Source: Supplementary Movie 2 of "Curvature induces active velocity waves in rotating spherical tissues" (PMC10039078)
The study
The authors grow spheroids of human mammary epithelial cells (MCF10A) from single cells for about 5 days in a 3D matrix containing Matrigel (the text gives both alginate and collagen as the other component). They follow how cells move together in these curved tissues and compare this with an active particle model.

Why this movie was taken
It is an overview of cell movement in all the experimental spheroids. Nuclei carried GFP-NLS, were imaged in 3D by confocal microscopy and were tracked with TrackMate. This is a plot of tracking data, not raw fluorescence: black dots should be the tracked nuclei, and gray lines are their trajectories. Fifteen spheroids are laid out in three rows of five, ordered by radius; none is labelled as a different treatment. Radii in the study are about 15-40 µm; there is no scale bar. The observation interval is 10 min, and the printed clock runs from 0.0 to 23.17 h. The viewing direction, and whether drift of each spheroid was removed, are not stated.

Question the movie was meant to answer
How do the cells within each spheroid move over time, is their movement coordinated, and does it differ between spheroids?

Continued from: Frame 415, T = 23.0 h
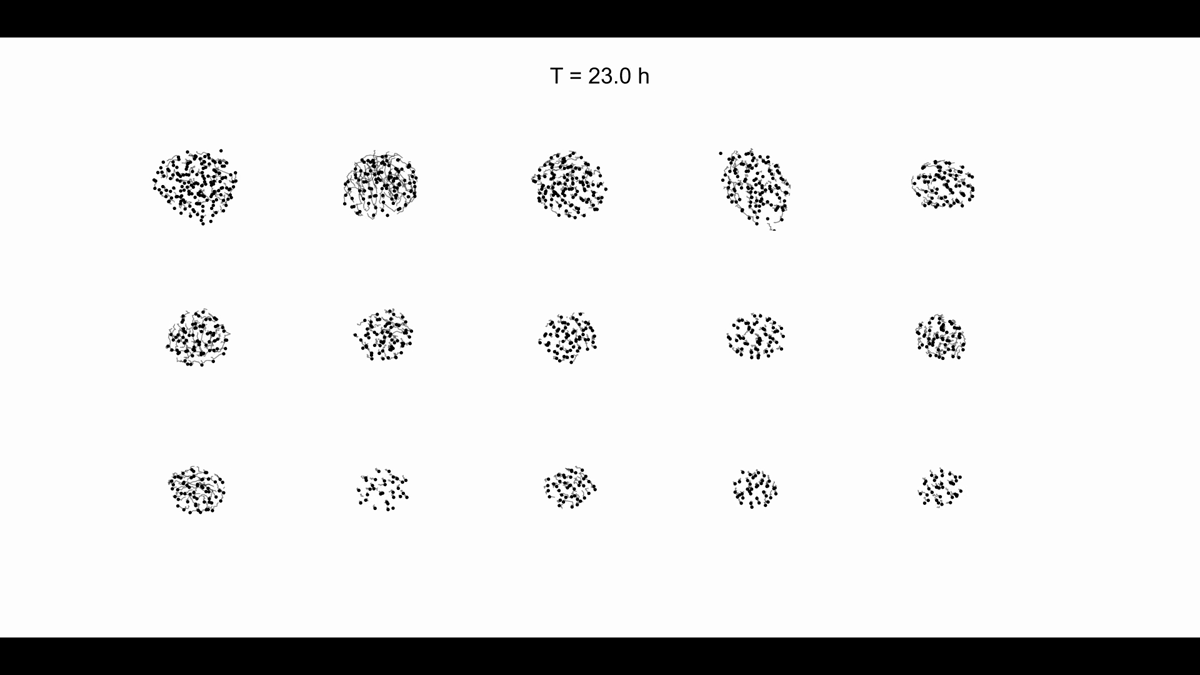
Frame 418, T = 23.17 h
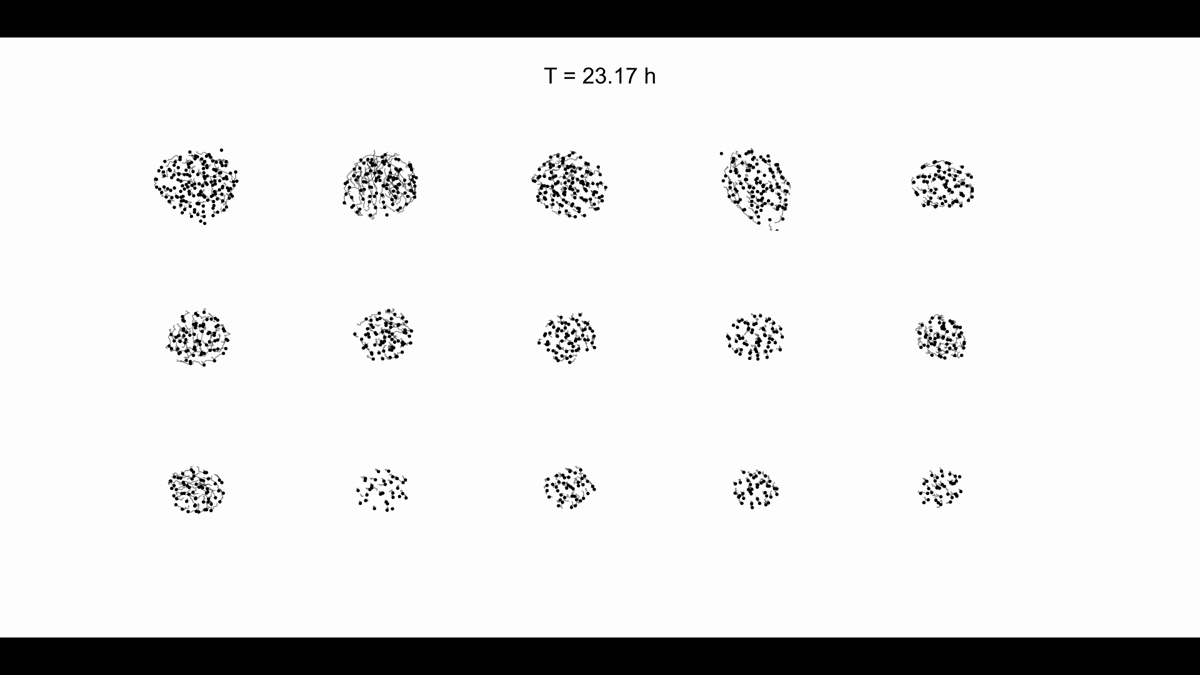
Most spheroids change little in this last 10-minute step. The second-largest spheroid's cells still leave steep paths that hook at the lower margin as nuclei probably pass from one face to the other, which supports an axis near the image plane; fewer of its nuclei are detected, so some of the late thinning may be lost tracking. Curved paths persist in the first spheroids of the middle and bottom rows, while the largest shows no net circulation.

Over the day, cells in many of these closed tissues shared a direction, each tissue on its own schedule and in its own sense. Several reversed their visible circulation, some by carrying the axis through the image plane while moving, others after slowing and losing order. This fits polarity aligned by contact between neighbours and disturbed by each cell's own fluctuations, though neither polarity nor force was measured. Size alone does not predict persistence: one tissue of a few dozen cells turned one way for most of nine hours. Nuclei also became more numerous in most spheroids, nearly doubling in the first of the bottom row, which fits continued division alongside rotation.

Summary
Each spheroid is a closed mammary epithelial tissue. In such tissues, junctions are known to couple neighbours and integrins to grip the matrix; with no free edge, cells that align their polarity can keep moving by circulating. Here the two largest spheroids, and two in the middle row, were already rotating within the first hour, and not all in the same sense. The largest turned counter-clockwise, speeding up from about 10° to 24° per hour by 7-8 h. From about 10 h it slowed, and by 12.33 h its arcs survived on one flank only; they faded after 15 h, and a weak turn in the opposite sense appeared only near 19.5-21.5 h. The second-largest slowed and lost order near 2.5-3 h, then restarted in the opposite sense. It kept moving from 4.5 h on while its pattern changed from rings to crossing paths (6 h), long parallel paths (14-19 h) and arcs again (about 21 h), probably because its rotation axis wandered. Smaller spheroids also rotated: the third of the bottom row for most of 6.5-15 h, the smallest from about 6.5 to 10 h. Probably, contact between neighbours aligns polarity while each cell's fluctuations disturb it.

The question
The movie answers this largely. Cells in many spheroids do move together, shown by nested rings in the largest (6.0 h) and long parallel paths in the second-largest (18.83 h) inside outlines that stay in place. Where paths are parallel, similar numbers of nuclei travel each way, as front and back faces of a rotating tissue would. Coordination changes with time, and several tissues reverse their visible circulation: the fourth of the middle row turns counter-clockwise at 14 h and clockwise at 18.83 h, passing through straight paths without stopping. Spheroids differ, on independent schedules and without a simple dependence on size. The flattened plot does not give depth, so the tilt of the axis is inferred, and each trail shows only about the last 1.7 h. With no perturbation, the mechanism remains untested.

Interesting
First, the largest spheroid loses its rotation after ten hours of steady turning, one flank before the other, as its outline flattens. The nuclei themselves move at less than half their peak speed by 16 h, so broken tracks or a tilted axis do not explain it. I am confident of the slowing and loss of shared circulation, not of the cause. Polar order from the 3D tracks would show whether alignment or speed failed first; E-cadherin and integrin imaging would test whether adhesion changed.

Second, circulation reverses in two different ways. The second-largest slows, loses order and restarts the other way near 3 h, whereas the fourth of the middle row appears to swing its axis through the image plane with no loss of motion. I am fairly confident of the reversals, less so of the routes. The 3D angular velocity, compared with tissue shape and local matrix structure, would show whether the axis wanders randomly or is guided.

Third, the fourth-largest gradually elongates, yet it circulates clockwise at 9-11 h and counter-clockwise along its flanks at the end. Elongation therefore does not prevent rotation, but it might slow it or fix its axis. Confidence is low, since this is one spheroid. Confinement to round and elongated shapes, with live actin and laminin imaging, would test this.

